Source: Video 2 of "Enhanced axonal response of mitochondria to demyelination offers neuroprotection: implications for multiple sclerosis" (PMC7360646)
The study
The authors label neuronal mitochondria in cultured mouse cerebellar slices and other systems, remove myelin with lysolecithin, and study mitochondria in the axon and axon survival.

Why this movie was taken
It probably belongs to the myelinated control set (Videos 1-5), the counterpart of a demyelinated set (Videos 6-10); the file has no descriptive caption, so the myelin status is inferred from file order. It shows the proximal axon of one Purkinje cell in a live slice from wild-type mouse pups. Mitochondria carry the photoconvertible protein mito-mEOS2 (lentivirus). A 405 nm laser turned those in the most proximal 50 µm from green to red just before filming: red marks mitochondria already there, green marks unconverted ones. In the paper's figure the cell body is at the left, so left to right is anterograde. Single panel; confocal stacks (8-12 µm deep) of an 85 µm segment, one per minute for 20 min. No scale bar or clock is visible in the frames shown.

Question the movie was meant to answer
Do mitochondria move into, out of or along this axon segment, and in which direction?

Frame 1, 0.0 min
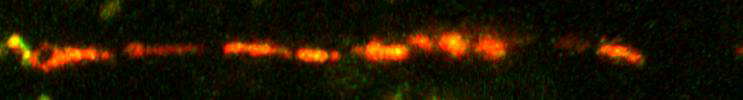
The Purkinje cell supplies its long axon with mitochondria, which make ATP for the ion pumps and buffer calcium. From other neurons we know that kinesin-1, through Miro and TRAK adaptors, carries them outward along microtubules and dynein carries them back, yet at any moment most axonal mitochondria are docked. Because the light-converted mito-mEOS2 marks the residents, the experiment can separate them from unconverted newcomers. An unconverted mitochondrion entering from the soma end would show anterograde supply, and a resident leaving distally would show export. Myelin, inferred to be intact here, matters because it lowers the axon's cost of conduction.

At the start, the axon holds a discontinuous row of elongated or clustered mitochondria, nearly all converted, with empty stretches of axoplasm between them. Some clusters probably contain several organelles that the confocal stack cannot separate. Converted mitochondria continue well into the distal part of the segment, so the edge of the converted zone is not sharp, and one frame cannot tell spread of the conversion light from earlier movement. Next to the presumed soma end, strong unconverted signal meets the residents, and a converted mitochondrion appears looped, or two overlap. The unconverted material could be mitochondria poised to enter or simply incompletely converted ones. Movement cannot yet be judged.

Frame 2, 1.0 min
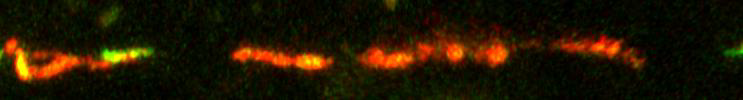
A mitochondrion rich in unconverted mito-mEOS2 has probably entered the axon from the soma, the first sign of anterograde supply. It lies just distal to the looped residents, about 6 µm long. Its outer tip is mainly unconverted, but its inner part is strong in both forms, so it is either partly converted or overlaps a resident. Conversion is irreversible, so the unconverted protein cannot come from a resident that changed back. If it is the unconverted material seen at the soma end a minute ago, it advanced roughly 10 µm, averaging about 0.2 µm/s, which is compatible with kinesin-driven runs and pauses. A mixed rod still lies against the loop, however, so that material may have stayed and the newcomer may have come straight from the soma. One-minute sampling leaves its path unseen, so a retrograde arrival from farther out remains possible.

The thin, dim resident that lay near this position is no longer visible along its outer stretch. It may have drawn somaward and now supply the converted signal under the newcomer. A run to the far cluster, where converted signal strengthens, would need about 0.8 µm/s and is less likely. The middle clusters largely hold their places, probably docked, though two of them now nearly touch. At the distal edge, unconverted signal replaces a converted spot, so traffic crosses there too, in an unknown direction.

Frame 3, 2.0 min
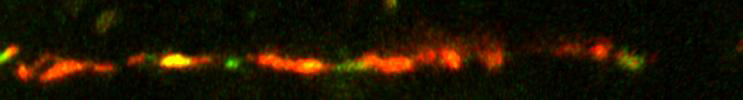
Mitochondria keep moving through this axon. The newcomer beside the looped residents has left its place, and a compact body with both forms of mito-mEOS2 about equally strong now lies some 6 µm farther out in formerly empty axoplasm. It is probably the same organelle moving anterograde, at about 0.1 µm/s. Because the newcomer was already strong in both forms a minute ago, no new fusion is needed to explain the mixture. It may be one partly converted mitochondrion, or a newcomer and a resident lying together. Thin converted strips flank it where the dim resident lay at 0.0 min, so that resident has probably come back or been refocused, and overlap remains possible. A small unconverted spot about 12 µm out is another candidate; it could be the newcomer's mainly unconverted tip, run ahead on its own, so identity stays uncertain.

Fresh unconverted signal at the soma end suggests that supply continues. More appears between the middle clusters, which otherwise stay put, consistent with docking. Distally, the unconverted signal at the edge has gone and mixed signal now caps the far cluster, about 11 µm closer to the soma. That would fit dynein-driven return, but an anterograde arrival is not excluded.

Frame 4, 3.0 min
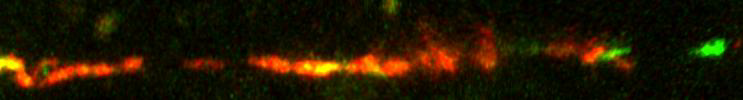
Mitochondria are now moving at both ends of the segment while most residents hold their places. The mixed-signal body has left its site within the minute, and both forms of mito-mEOS2 went with it. That favours one mitochondrion carrying both forms over a chance overlap with a docked resident, though two could have left together. Its destination is unseen. Stronger mixed signal now sits at the soma end, about 18 µm back, and in the first middle cluster, about 17 µm out. Either trip needs roughly 0.3 µm/s, within motor range, so my earlier anterograde reading remains a guess. The small unconverted spot has gone too.

Near the distal edge, a bright unconverted mitochondrion has appeared and another strip lies against the far cluster. Entry from the unconverted distal axon by dynein seems likeliest, but a fast outward run is possible. Near the soma, residents now form a longer, nearly continuous chain, through stretching or close packing; fusion cannot be shown.

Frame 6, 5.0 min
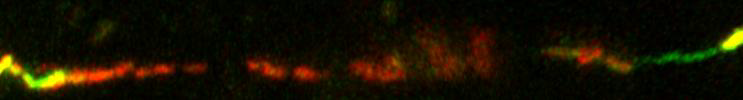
The axon takes up unconverted mitochondria at both ends while its residents shift slowly. Near the soma, the front of unconverted mito-mEOS2 advances minute by minute over about 5 µm, displacing or overlying converted signal. This supports anterograde supply, but at roughly 0.04 µm/s the advance is probably a brief run with long pauses, or one mitochondrion being drawn out along a microtubule. The converted chain also lengthens distally by about 7 µm, absorbing the isolated resident's place.

In the middle, the mixed-signal part of the first cluster left by 4.0 min, opening a gap, possibly to join the next cluster. The later dimming there is probably focus or display, not mitochondrial loss.

At the distal edge, a strongly mixed body appeared and a thin unconverted mitochondrion now stretches about 10 µm to the far residents. Its somaward reach fits dynein pulling against an anchored end; contact is visible, fusion is not.

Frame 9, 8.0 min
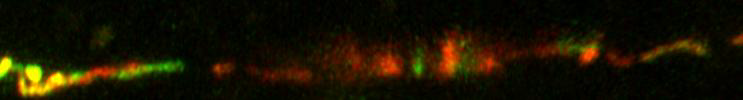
An unconverted mitochondrion has crossed the axon's interior past residents that mostly stay put, and another now lies between the middle clusters. At 6.0 min a stretched organelle about 9 µm long, nearly free of converted mito-mEOS2, filled the gap before the middle clusters, while mixed signal spread along the soma-side chain to about 12 µm. If it came from the unconverted front, it ran about 20 µm at roughly 0.35 µm/s, close to the 0.30 µm/s average in resting mouse sensory axons (PMC3876979). The distal strand is an unlikely source, because in the same minute it shortened into a bright body at the distal edge, as if its somaward end had let go.

The newcomer's next direction is unclear. A dim mixed strand lay nearer the chain at 7.0 min and a mainly unconverted strip leads the chain at 8.0 min; one organelle could have backed somaward about 4 µm a minute, or fresh supply could have moved out. Unconverted signal beside the far residents at 7.0 min would need an outward run near 0.7 µm/s, whereas a spot already among them at 6.0 min had only to slip 4 µm somaward.

At 8.0 min a thin mixed strand lies in the distal gap, near a converted body at the edge. The middle clusters' broad blur probably reflects tissue movement or focus, not swelling.

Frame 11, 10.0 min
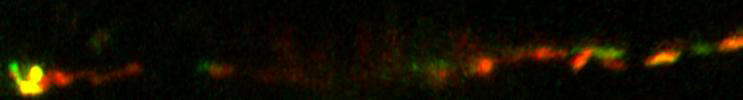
A newcomer may have stopped between the middle clusters. Unconverted signal stays within about 1 µm of the place where the small spot appeared at 8.0 min, although focus worsens there, so docking is likelier than passage; replacement by another organelle cannot be excluded. Near the soma, the unconverted strip leading the chain had left by 9.0 min, exposing a converted chain, and mixed signal appeared in the middle cluster about 25 µm farther out. If it was that strip, it ran at about 0.4 µm/s, a plausible kinesin speed. The strong unconverted signal among the far residents at 9.0 min is probably the organelle already beside them a minute or two earlier, now about 4 µm farther out. At 10.0 min another unconverted spot lies against the isolated resident, of unknown origin. Converted residents near the soma and in the far group largely hold their places.

Distally, the thin mixed strand left within a minute, and a compact mixed mitochondrion then occupied the emptied stretch, perhaps the same one returning. The converted body at the edge remains, so it is not shown to leave.

The middle clusters fade together, leaving haze across about 25 µm, so the axon there has probably slipped out of the imaged depth. Some may have moved out to the strengthened converted chain beyond, but mass export is unproven.

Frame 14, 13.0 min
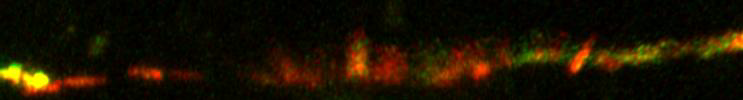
The axon keeps passing unconverted mitochondria between its residents, and now some residents near the soma shift too. By 11.0 min the outer part of the converted chain had parted from the rest and lay about 5 µm distally. That could be a slow anterograde shift or fission of one long mitochondrion. Meanwhile the isolated resident crept about 2 µm somaward by 12.0 min; by 13.0 min it was gone and the detached piece was brighter, so it may have backed up and joined it.

A small unconverted mitochondrion sat at the chain's tip at 11.0 min, unconverted signal touched the isolated resident at 12.0 min, and mixed signal strengthened a middle cluster at 13.0 min. One organelle running outward at 0.2-0.3 µm/s would explain all three, but identity is unproven. Unconverted signal showed again at its earlier place between the middle clusters at 11.0 min and lingered faintly, which supports docking there.

Distally, the compact mixed body advanced about 3 µm, then gave way to a largely unconverted strand; export is possible. By 13.0 min unconverted and mixed signal ran past the oblique resident on both sides, reaching about 7 µm somaward of it. That could be several mitochondria strung out or one moving somaward; the resident itself stays docked.

The middle clusters' return supports focus loss and weakens my suggestion that some had moved out.

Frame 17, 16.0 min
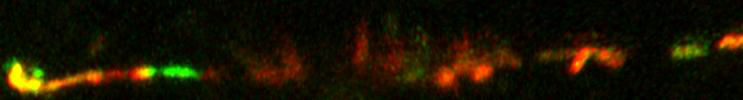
The axon now shows its clearest anterograde supply so far. At 15.0 min, unconverted mitochondria spread from the soma end along the resident chain. A minute later the chain shows mainly converted mito-mEOS2 again, and a bright, almost purely unconverted mitochondrion about 5 µm long lies just beyond its tip. Its front gained about 8 µm, averaging 0.13 µm/s, which fits a kinesin run with pauses. Retrograde arrival is less likely because the signal appeared in order from soma outward. Mixed signal at the chain's tip could be a second newcomer overlapping a resident; fusion is unproven.

The residents moved too: by 14.0 min the chain lengthened by about 5 µm, and the detached piece moved outward before slipping back to meet it.

Distally, a compact mixed body beside the oblique resident gave way at 15.0 min to an unconverted mitochondrion about 8 µm farther out, leaving converted signal behind. That favours a passing newcomer overlapping a resident over fusion. It then stayed put, so export is not shown.

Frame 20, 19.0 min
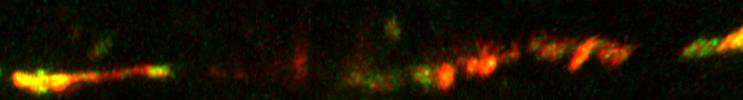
The axon completes the delivery it had begun: the bright unconverted mitochondrion leaves the chain's tip by 17.0 min and probably continues outward. Faint unconverted signal appears about 9 µm farther out at 17.0 min, then roughly another 9 µm on at 18.0 min. This stepwise advance, averaging 0.15 µm/s, fits kinesin transport. Its dimness may reflect the axon lying partly out of focus there, so identity is unproven. By 19.0 min mixed signal lies just beyond, perhaps the newcomer slowing beside residents.

Unconverted signal also left the chain's tip, exposing a converted end, which supports overlap there over fusion. At 18.0 min the isolated resident's site turned mixed, then dimmed as a mixed body appeared at the tip, about 6 µm somaward. That could be dynein-driven return, or another newcomer from the soma.

The looped residents near the soma straighten along the axon. Farther out, the oblique resident stays docked, and the distal unconverted strand largely holds its place, now touching converted neighbours; export remains unshown.

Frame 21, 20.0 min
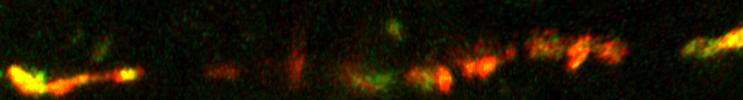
The mixed mitochondrion near the soma is now moving back toward the cell body. It shifts about 4 µm somaward, roughly 0.06 µm/s, and leaves a little converted signal beyond it. This strengthens the dynein-driven return suggested at 19.0 min, although the chain's tip also retracts about 3 µm and its soma end bends again, so the whole chain may be recoiling. The straightening was therefore temporary. Residents farther out barely shift, which argues against slice drift.

Farther along, the newcomer delivered since 16.0 min probably slows: unconverted signal strengthens where mixed signal lay at 19.0 min, its centre only about 1 µm farther out. Focus could contribute to the brightening. The unconverted signal beside the first bright resident, long held in almost the same place, weakens as converted signal spreads over it. It is therefore probably a second, docked mitochondrion rather than the newcomer stepping back. At the distal edge, unconverted signal overlaps converted mitochondria more; fusion and export remain unproven.

Over 20 minutes, this axon probably received mitochondria from its soma and moved some both ways past largely docked residents. One-minute sampling leaves most identities uncertain, and one axon cannot show what myelin contributes.

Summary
The Purkinje axon depends on motors to bring mitochondria from its soma and return some, while docked mitochondria supply ATP and buffer calcium locally. At 0.0 min, converted residents formed a discontinuous row, with unconverted signal at the presumed soma end. By 1.0 min a mitochondrion rich in unconverted protein, but also carrying or overlapping converted protein, had probably entered from the soma; by 3.0 min unconverted ones lay at the distal edge. From 6.0 to 13.0 min, unconverted mitochondria appeared in several gaps between residents. One that appeared among the middle clusters at 8.0 min probably docked, because unconverted signal recurred within about 1 µm there to the end. The clearest supply came at 15.0-16.0 min, when unconverted signal advanced from the soma end past the resident chain's tip. It probably continued outward through 18.0 min at about 0.15 µm/s and then slowed. At 19.0-20.0 min a mixed mitochondrion moved somaward, perhaps as the chain recoiled. Many residents, notably the oblique distal one after 10.0 min, stayed put, consistent with docking. Shared blurring of the middle clusters probably reflects focus, so it is not evidence of mitochondrial loss.

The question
The movie answers partly. Mitochondria do move along this segment, and unconverted ones probably enter from the soma. The 15.0-16.0 min frames show this best, with 17.0-18.0 min suggesting onward anterograde travel. The inferred rates, mostly 0.1-0.4 µm/s, bracket the 0.30 µm/s average in resting mouse sensory axons (PMC3876979). In a second axon filmed for the presumed control set, unconverted signal also spreads from the same end, which supports the inferred soma direction. Retrograde movement is weaker: the isolated resident crept about 2 µm somaward at 10.0-12.0 min, and the shift at 19.0-20.0 min could be chain recoil. The unconverted mitochondrion at the distal edge at 3.0 min may have entered from the distal axon or run outward unseen. Exit is not shown, because no resident was followed beyond the segment. One-minute sampling, overlap and focus changes leave most identities uncertain. One axon cannot establish a rate or myelin's role.

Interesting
1. Unconverted mitochondria seem to pass residents without lasting mixing: converted signal reappears after they leave (14.0-15.0 and 16.0-17.0 min). Fusion may be rare here, or contacts brief. Moderate confidence. Second-scale imaging, with and without mitofusin knockdown, would test this.

2. Some newcomers may stop. Unconverted signal recurs at one place between the middle clusters from 8.0 min, and compact mitochondria at the soma end are strong in both forms from 8.0 to 20.0 min. The first may be docking or repeated arrivals; the second may be pausing, overlap, fusion or incomplete conversion, and saturated signal hides how much of each form is present. Low to moderate confidence. Faster, in-focus imaging with syntaphilin and initial-segment markers would locate stops, and converting one mitochondrion would reveal matrix exchange.

3. The soma-side resident chain lengthens, parts at 11.0 min, rejoins or closes up, and retracts at 20.0 min. Opposing motors may pull on partly anchored mitochondria, or fission may occur. The shape change is fairly certain, its cause is not. An outer-membrane label would test continuity; inhibiting dynein or depleting the anchor syntaphilin would test the forces.

